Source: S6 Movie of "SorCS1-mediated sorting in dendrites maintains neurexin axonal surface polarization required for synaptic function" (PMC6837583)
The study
The authors ask how neurons distribute the synaptic adhesion protein neurexin-1α (Nrxn1α) between axon and dendrites, using cultured rodent neurons, tagged proteins and live imaging.

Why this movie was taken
It follows newly made Nrxn1α in an immature neuron, a wild-type rat cortical neuron after 3 days in culture. The cell makes EGFP-tagged Nrxn1α carrying a streptavidin-binding tag, plus a streptavidin 'hook' that holds it in the endoplasmic reticulum (RUSH system). Biotin, added 10 min after imaging began, frees the protein from the hook. The grayscale is inverted, so darker means more EGFP-Nrxn1α. The axon, identified by live staining for the axon initial segment protein Neurofascin (not shown as a separate colour), is labelled in red in the first frame. Single panel; confocal z-stacks every 5 min for 2.5 h (31 frames), at room temperature with protein synthesis blocked by cycloheximide. Clock in h:min:s; scale bar 20 µm.

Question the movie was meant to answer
After biotin is added, does the Nrxn1α signal change in the cell body, the axon and the other neurites, and if so when and how?

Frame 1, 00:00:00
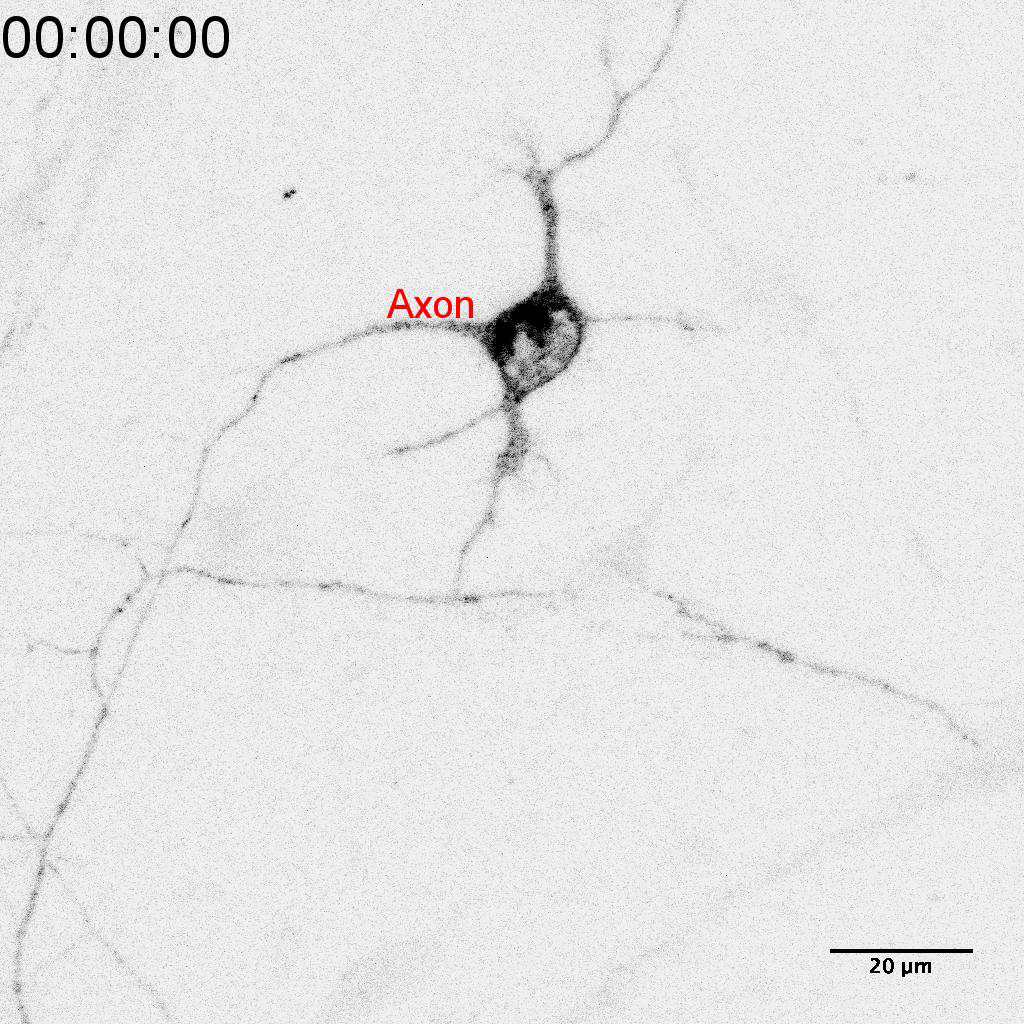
This young cortical neuron is holding its newly made Nrxn1α in the endoplasmic reticulum, where the streptavidin hook binds the tag; biotin will not arrive for another 10 min. EGFP-Nrxn1α is densest in the cytoplasm on the side of the soma where the axon and the thick upper neurite emerge, and it forms a thin rim around the paler nucleus, as expected for ER packed beside and around it.

Nrxn1α is a membrane-spanning adhesion protein, known mainly for its presynaptic role. It normally leaves the ER, is processed in the Golgi and travels in carriers, moved by microtubule motors, to the surface of axon or dendrites. Biotin should release the trapped pool together, and because cycloheximide blocks new synthesis, later changes should largely report redistribution of existing protein. The test is which neurites receive it, and when.

The ER is continuous and extends into neurites, which probably explains the faint, mostly smooth signal already in the thick upper and lower neurites, the thinner processes and the long, Neurofascin-identified axon. Signal there is therefore not yet evidence of delivery. A few darker spots along the processes could be ER-filled swellings or a little leaked protein; a single frame cannot distinguish them.

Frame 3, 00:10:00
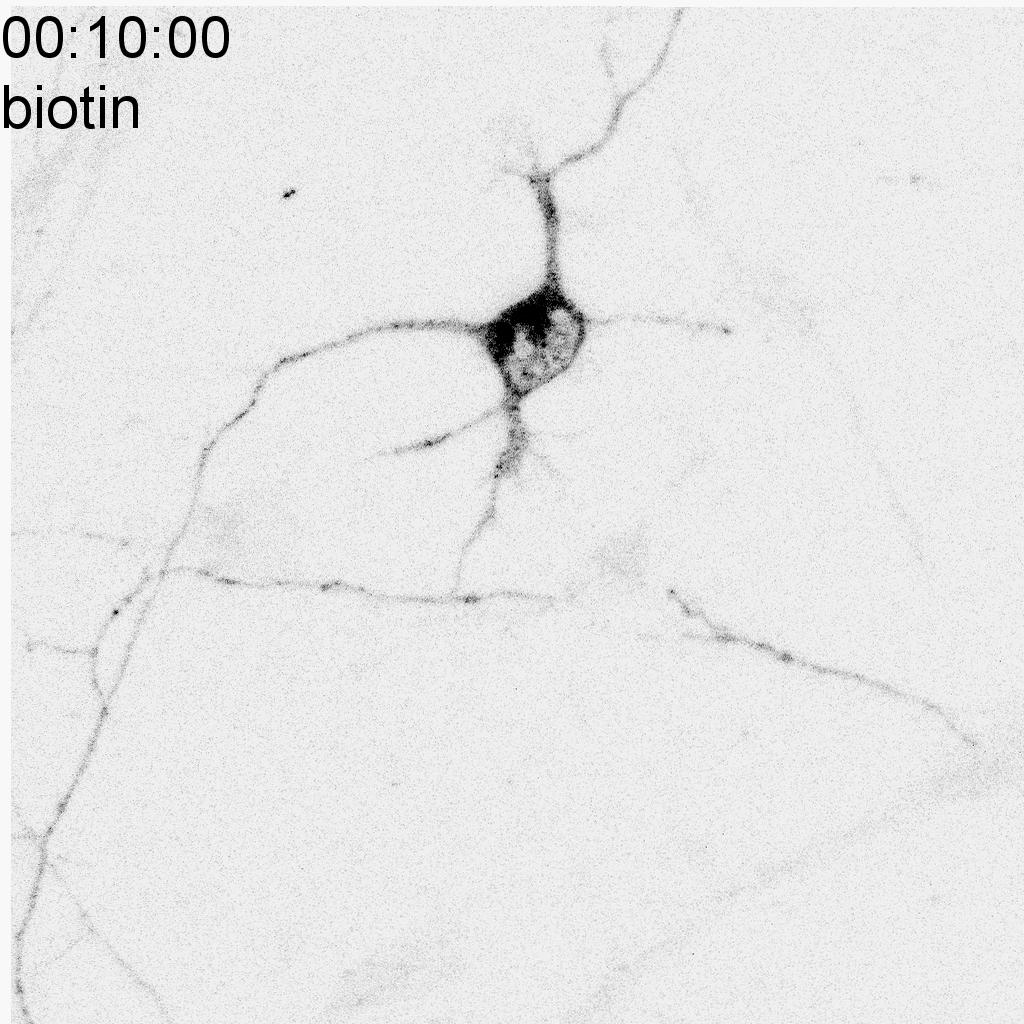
The neuron still holds most of its Nrxn1α in the endoplasmic reticulum. Biotin is only now being added, so these ten minutes serve as the baseline for the release. The somatic pool stays dense beside the nucleus, and neither the axon nor the other neurites gain signal consistently along their length, so the hook appears to be retaining the protein well. The pool is already paling a little, though: total soma signal falls by about 7% and the nuclear area by about a fifth, through bleaching or ER shifting, so slow fading alone cannot later count as release.

The retained pool is not static. In the short neurite beneath the axon, a dense patch near the tip sharpens and moves about 3 µm toward the soma, while smaller patches along the axon change position or strength. In other neurons ER tubules and sheets continually remodel and slide along microtubules, which probably explains this redistribution; the patch's few tenths of a micrometre per minute is far slower than motor-driven carriers usually run. A few leaked carriers are also possible, but 5 min sampling cannot track them. The fine filopodia on the thick neurites also change shape, showing that the cell is still exploring its surroundings. Later delivery must exceed this background of moving patches.

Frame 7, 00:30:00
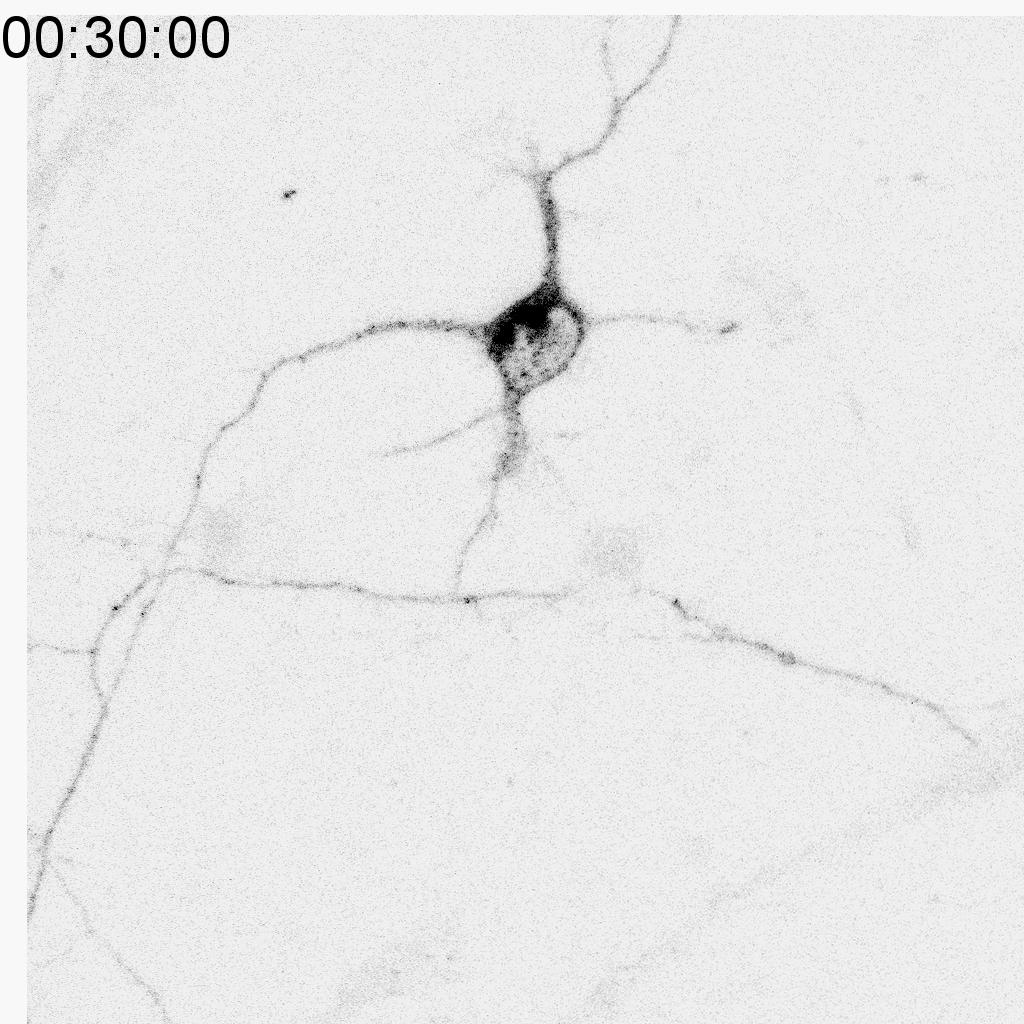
Twenty minutes after biotin, the neuron shows no clear sign that its Nrxn1α has left the endoplasmic reticulum: most is still in the cell body and no wave of delivery enters any neurite. The dense pool beside the nucleus looks somewhat more compact and the signal over the nucleus has faded further, but this is a slow drift that began before biotin and has not sped up since. ER rearrangement or bleaching could explain it as well as the first freed protein gathering in the Golgi.

The lag is plausible: other RUSH cargo in neurons at 37 °C leaves the Golgi about 20–30 min after biotin (PMC9894587), and room temperature probably slows that traffic. The proximal axon and thick upper neurite stay within their baseline range, and axonal patches still come and go.

The clearest change is in the short neurite beneath the axon. Its patch continues the inward slide begun before biotin, about 10 µm in the 20 min since imaging began, and is gone by 25 min, leaving the outer part of that neurite about half as dense as at the start. Because the movement predates release, it is probably ER or a trapped compartment withdrawing, not delivery.

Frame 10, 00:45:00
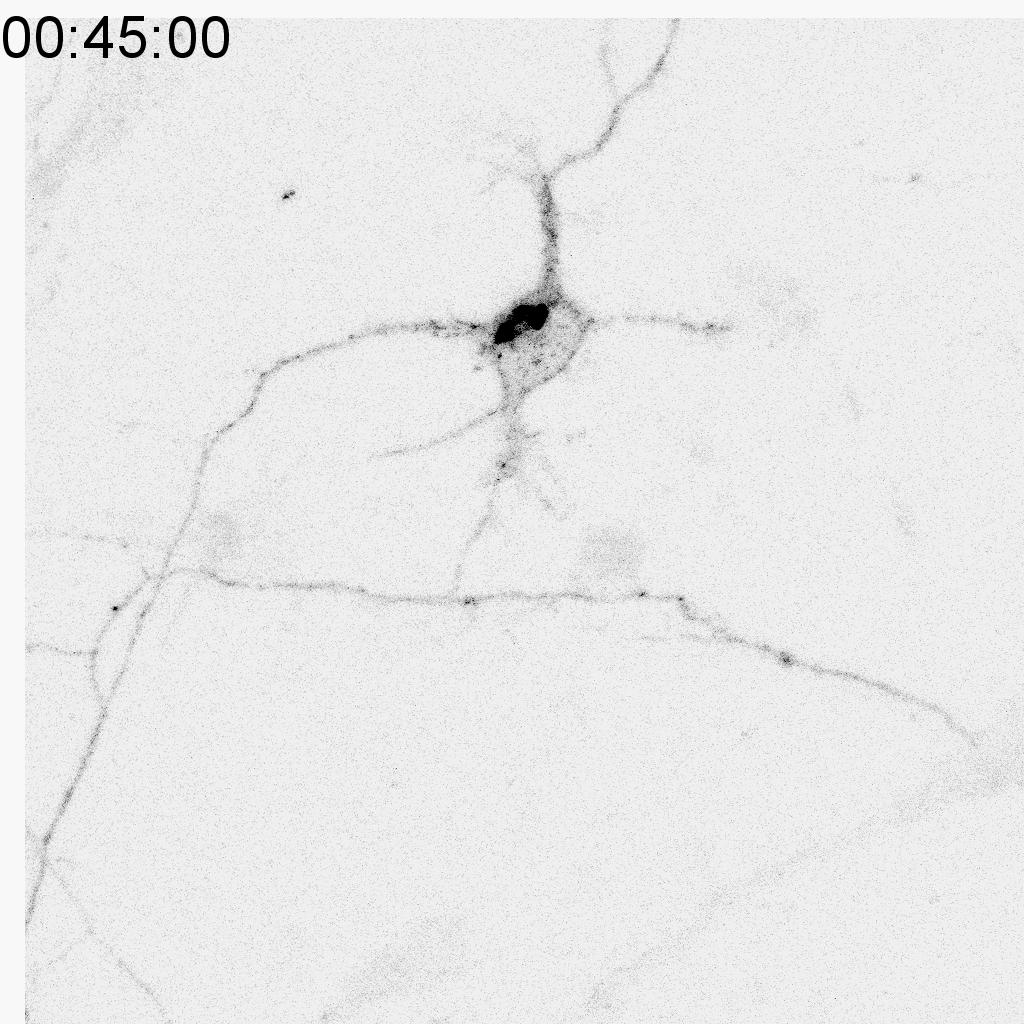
The freed Nrxn1α is now leaving the ER and collecting in what is very probably the Golgi. At 35 min the diffuse pool turns grainy, with spots around the soma and in the thick upper neurite, probably ER exit sites or ER-to-Golgi carriers. By 40 min the protein has condensed into a lobed body beside the nucleus, which is sharply outlined by 45 min; the dense area shrinks by half in these 15 min. Meanwhile the nuclear rim and surrounding cytoplasm fade. A focus change would dim everything together, but the distal axon holds steady, so this is redistribution, though there is still no Golgi marker.

The neurites near the soma empty as well, as expected if their ER is part of the same pool and drains partly back toward the soma. The thick lower neurite loses about half its signal, the upper one less, and the first 20 µm of the axon about a third. What remains in the proximal axon looks more punctate by 45 min, possibly including first post-Golgi carriers, but their direction cannot be read at 5 min sampling and the axon is losing protein overall. The short neurite opposite the axon is the exception: the patch near its tip spreads inward and it gains a few spots. Most Nrxn1α still seems to be in the Golgi, awaiting export.

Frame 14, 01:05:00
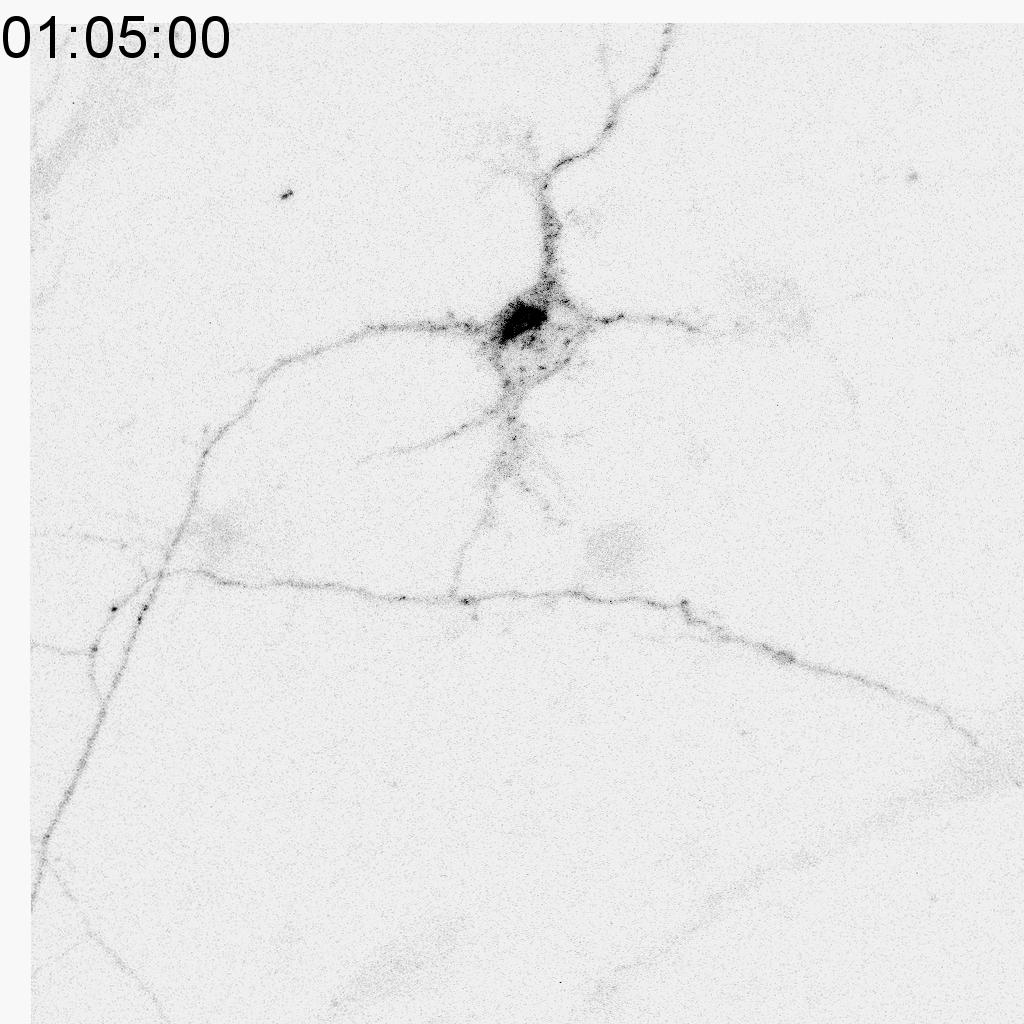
The neuron has probably begun exporting Nrxn1α from the Golgi, and the carriers do not seem reserved for the axon. The lobed Golgi-like body draws into a smaller, blunter mass with a softer edge by 65 min, while distinct puncta multiply in the soma and thick upper neurite. Saturation hides how much protein has left, and some somatic spots could still be ER-to-Golgi traffic.

Puncta appear in every other neurite. A dense spot lies in the thin outer branch of the upper neurite, about 25 µm from the soma, at 55 min; spots there sit nearer the soma at 60 and 65 min, so some traffic may already run inward. This branch's outermost stretch also rises above its pre-release level. The neurite beneath the axon carries a spot at its base at 50 min and one farther out at 55 min. The thick lower one and its branches gain puncta at 55 min, and the base of the neurite opposite the axon reaches more than twice its earlier signal at 65 min. A cluster beside the soma beneath the axon is strong only at 60 min. Such turnover fits motor-driven carriers, though their direction is unresolved.

The axon gains nothing overall: it stays punctate near the soma, but between about 10 and 30 µm out it keeps losing signal, to roughly half to two-thirds of its pre-release level, and the distal axon shows no sustained rise. Nrxn1α could be sorted slowly into the axon, or first pass through the somatodendritic surface and endosomes; total EGFP signal cannot yet separate these routes.

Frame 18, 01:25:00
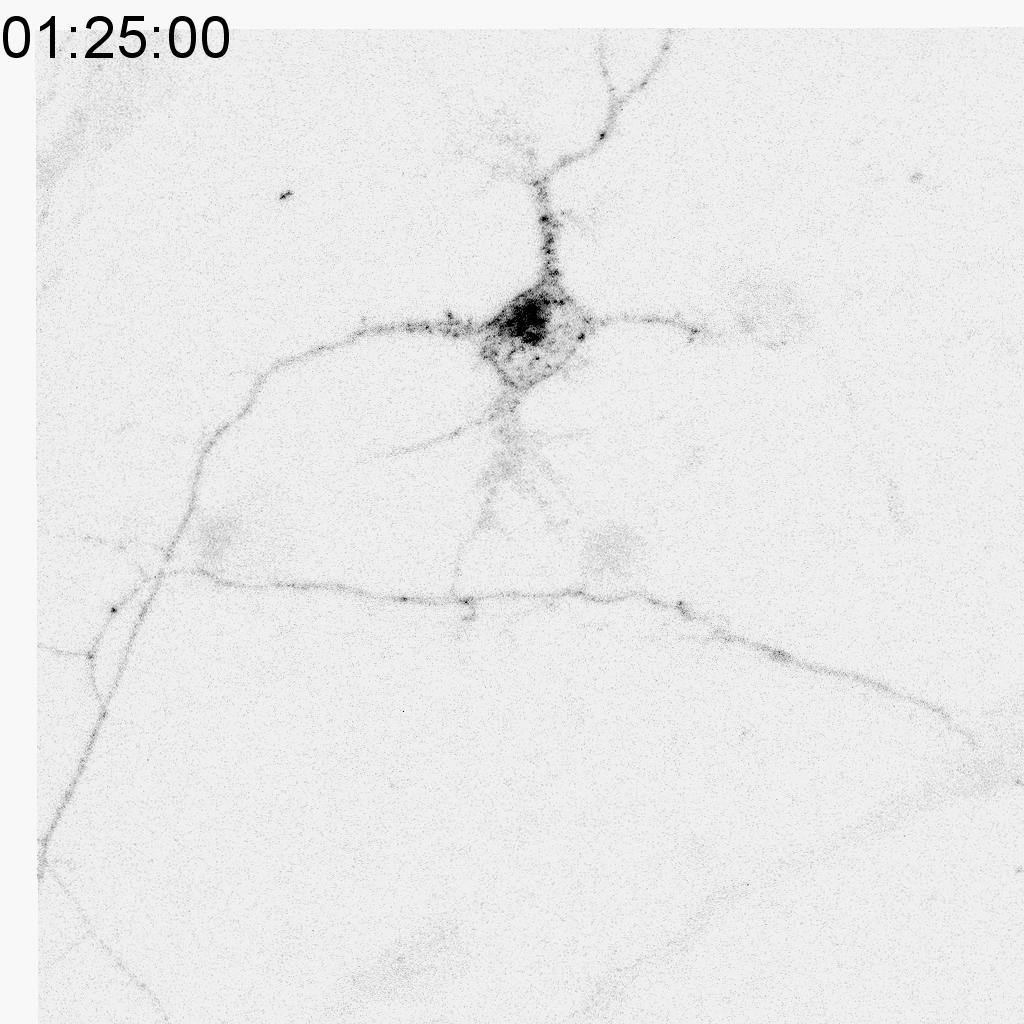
The neuron is now loosening its Golgi-like store, and Nrxn1α is spreading through the soma into its neurites and back into the base of the axon. The solid mass breaks into a looser, patchy body by 85 min: its most saturated part shrinks while dimmer material spreads around it and puncta fill the surrounding cytoplasm. The soma's edge becomes better outlined, which may mark the first Nrxn1α reaching the plasma membrane, but carriers or endosomes just beneath it would look similar without a surface label.

Delivery is uneven. The thick upper neurite's fine grains give way to fewer, larger puncta, possibly clustered carriers or endosomes holding internalised protein, and a dense cluster stands at the fork of its outer branch at 75 min. In the neurite opposite the axon, spots lie about 9 µm out at 70 min, 12–14 µm at 75 min and 15 µm at 85 min, an order that suggests outward transport, and its middle stretch holds about twice its pre-release signal. The lower neurite receives only a brief pulse: puncta gather at its base at 70 min, a dense spot sits there with another farther out at 75 min, and both are gone by 80 min.

The proximal axon and its small side protrusions become denser and more punctate, but this only begins to refill what drained after release: the first 14 µm or so approaches its earlier level, while the stretch beyond is still well below it. The distal axon shows no sustained rise, so any axonal delivery remains confined near the soma.

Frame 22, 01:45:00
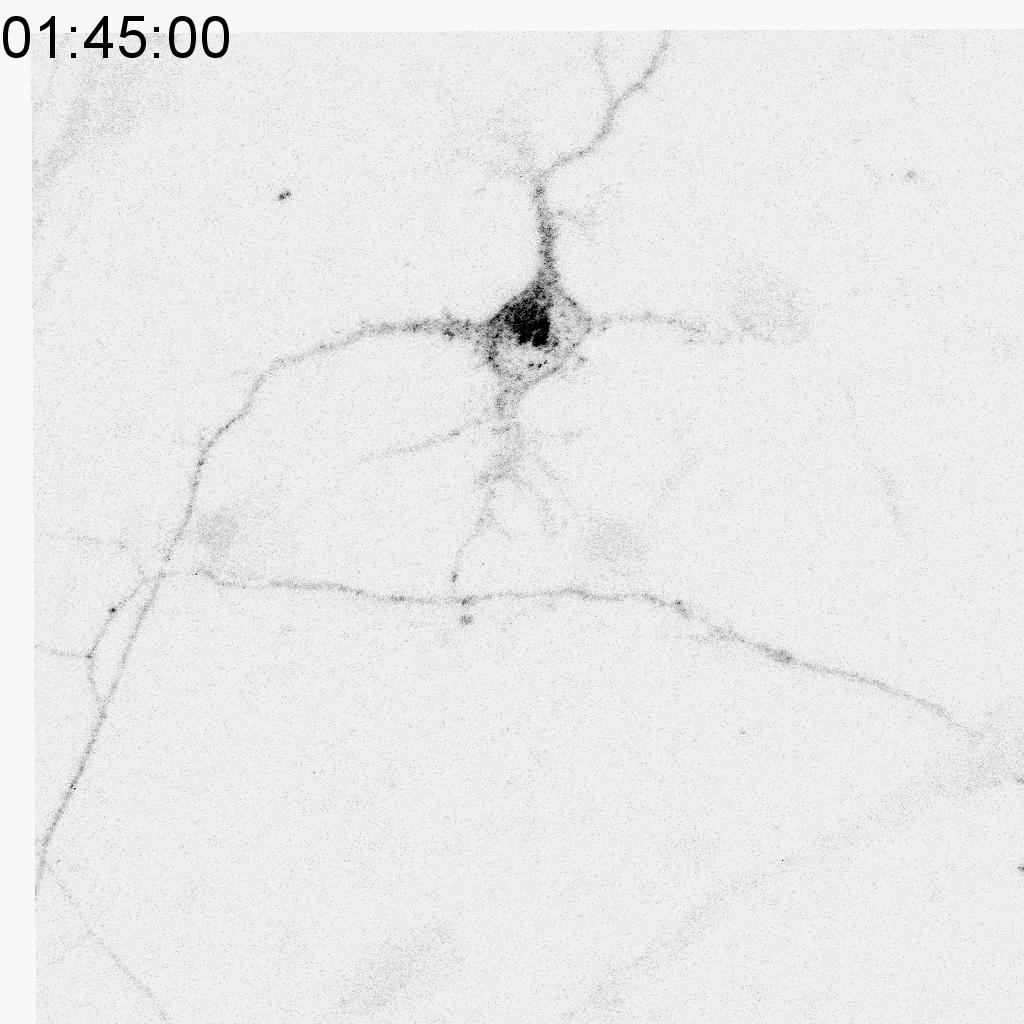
The neuron now appears to be sending Nrxn1α farther from the soma, in small batches and by more than one route. In the thick lower neurite, puncta gather at the base at 90 min, reach the branching region by 95 min, lie farther along its thin branch at 100 min and near that branch's end at 105 min. This sequence suggests net outward transport, probably by motor-driven carriers that pause often, though 5 min sampling cannot prove they are the same ones. The short neurite opposite the axon gains a dense stretch only briefly, at 100 min.

A spot also appears at the axon's first bend at 95 min and another about 20 µm farther out at 100 min, and by 105 min faint spots line the axon around its second bend. These are a first hint of carriers passing beyond the proximal axon. The stretch between the axon's base and its first bend is still below its pre-release level, and the distal axon as a whole is no denser.

The Golgi-like mass broadens within the soma and stays saturated at its centre, so a large store remains. The upper neurite's large puncta give way to finer, smoother signal, perhaps as carriers disperse or fuse with the surface.

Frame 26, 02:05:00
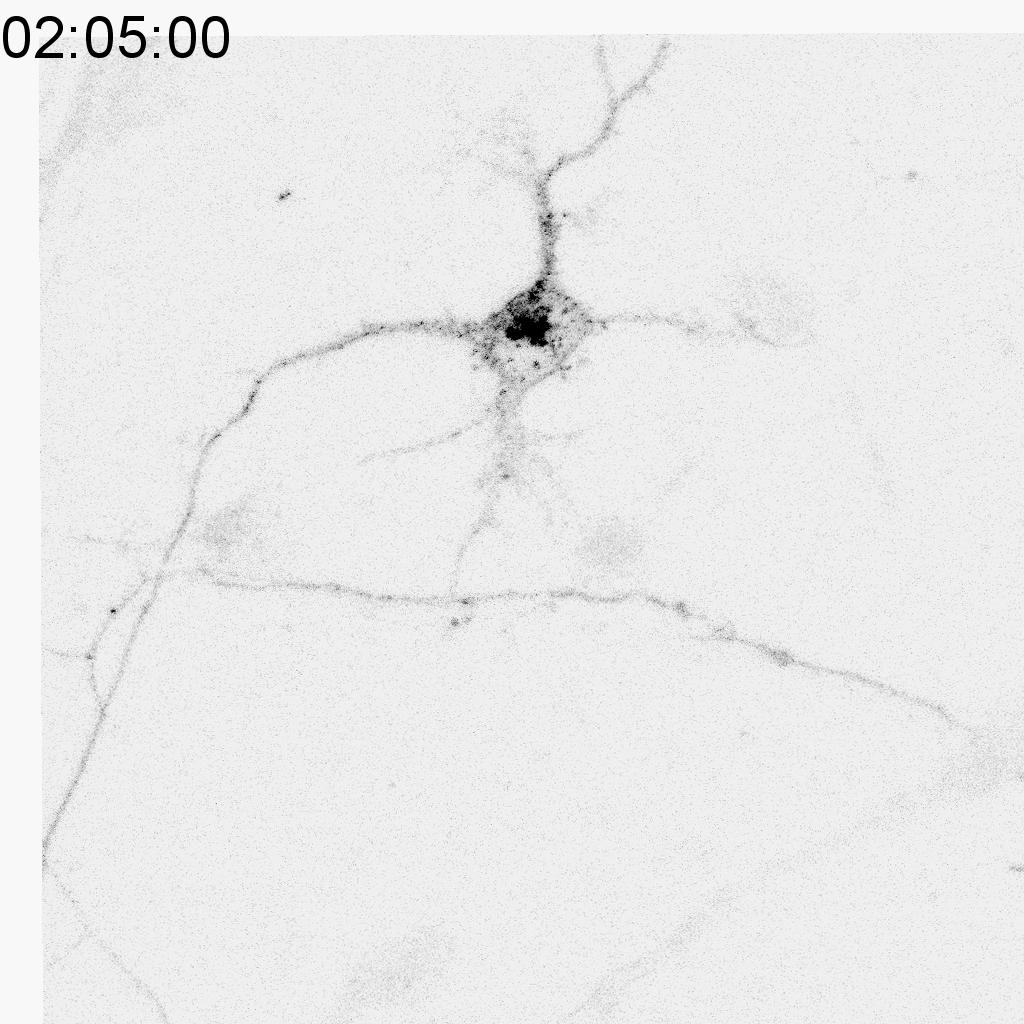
The neuron is now refilling the axon with Nrxn1α and appears to be moving it beyond the proximal part. The stretch about 14–26 µm from the soma, which had stayed at roughly 60% of its pre-release level, returns to about that level by 120–125 min, even though bleaching is slowly dimming the cell. Around and past the axon's first bend, single spots at 110 and 115 min give way to several at 120 min and a dense, beaded stretch at 125 min, while signal nearest the soma thins. This strengthens the hint at 95 to 100 min and fits carriers advancing in batches, though the distal axon still shows no sustained rise.

Dendrite-like neurites remain in the traffic. Large puncta return to the upper neurite, with one far along it at 115 min. In the lower neurite, a spot near its thin branch's end is lost by 115 min, then one appears mid-branch at 120 min and nearer the soma at 125 min, possibly returning endosomes or carriers reversing. Neither thick neurite regains its pre-release signal, so the refilling is particular to the axon.

In the soma, the Golgi-like mass tightens into a sharply lobed core. The haze around it thins but persists as a grainy field between the core and the bases of the axon and upper neurite, and discrete puncta probably mix post-Golgi carriers and endosomes. The core is still saturated, so a substantial store remains.

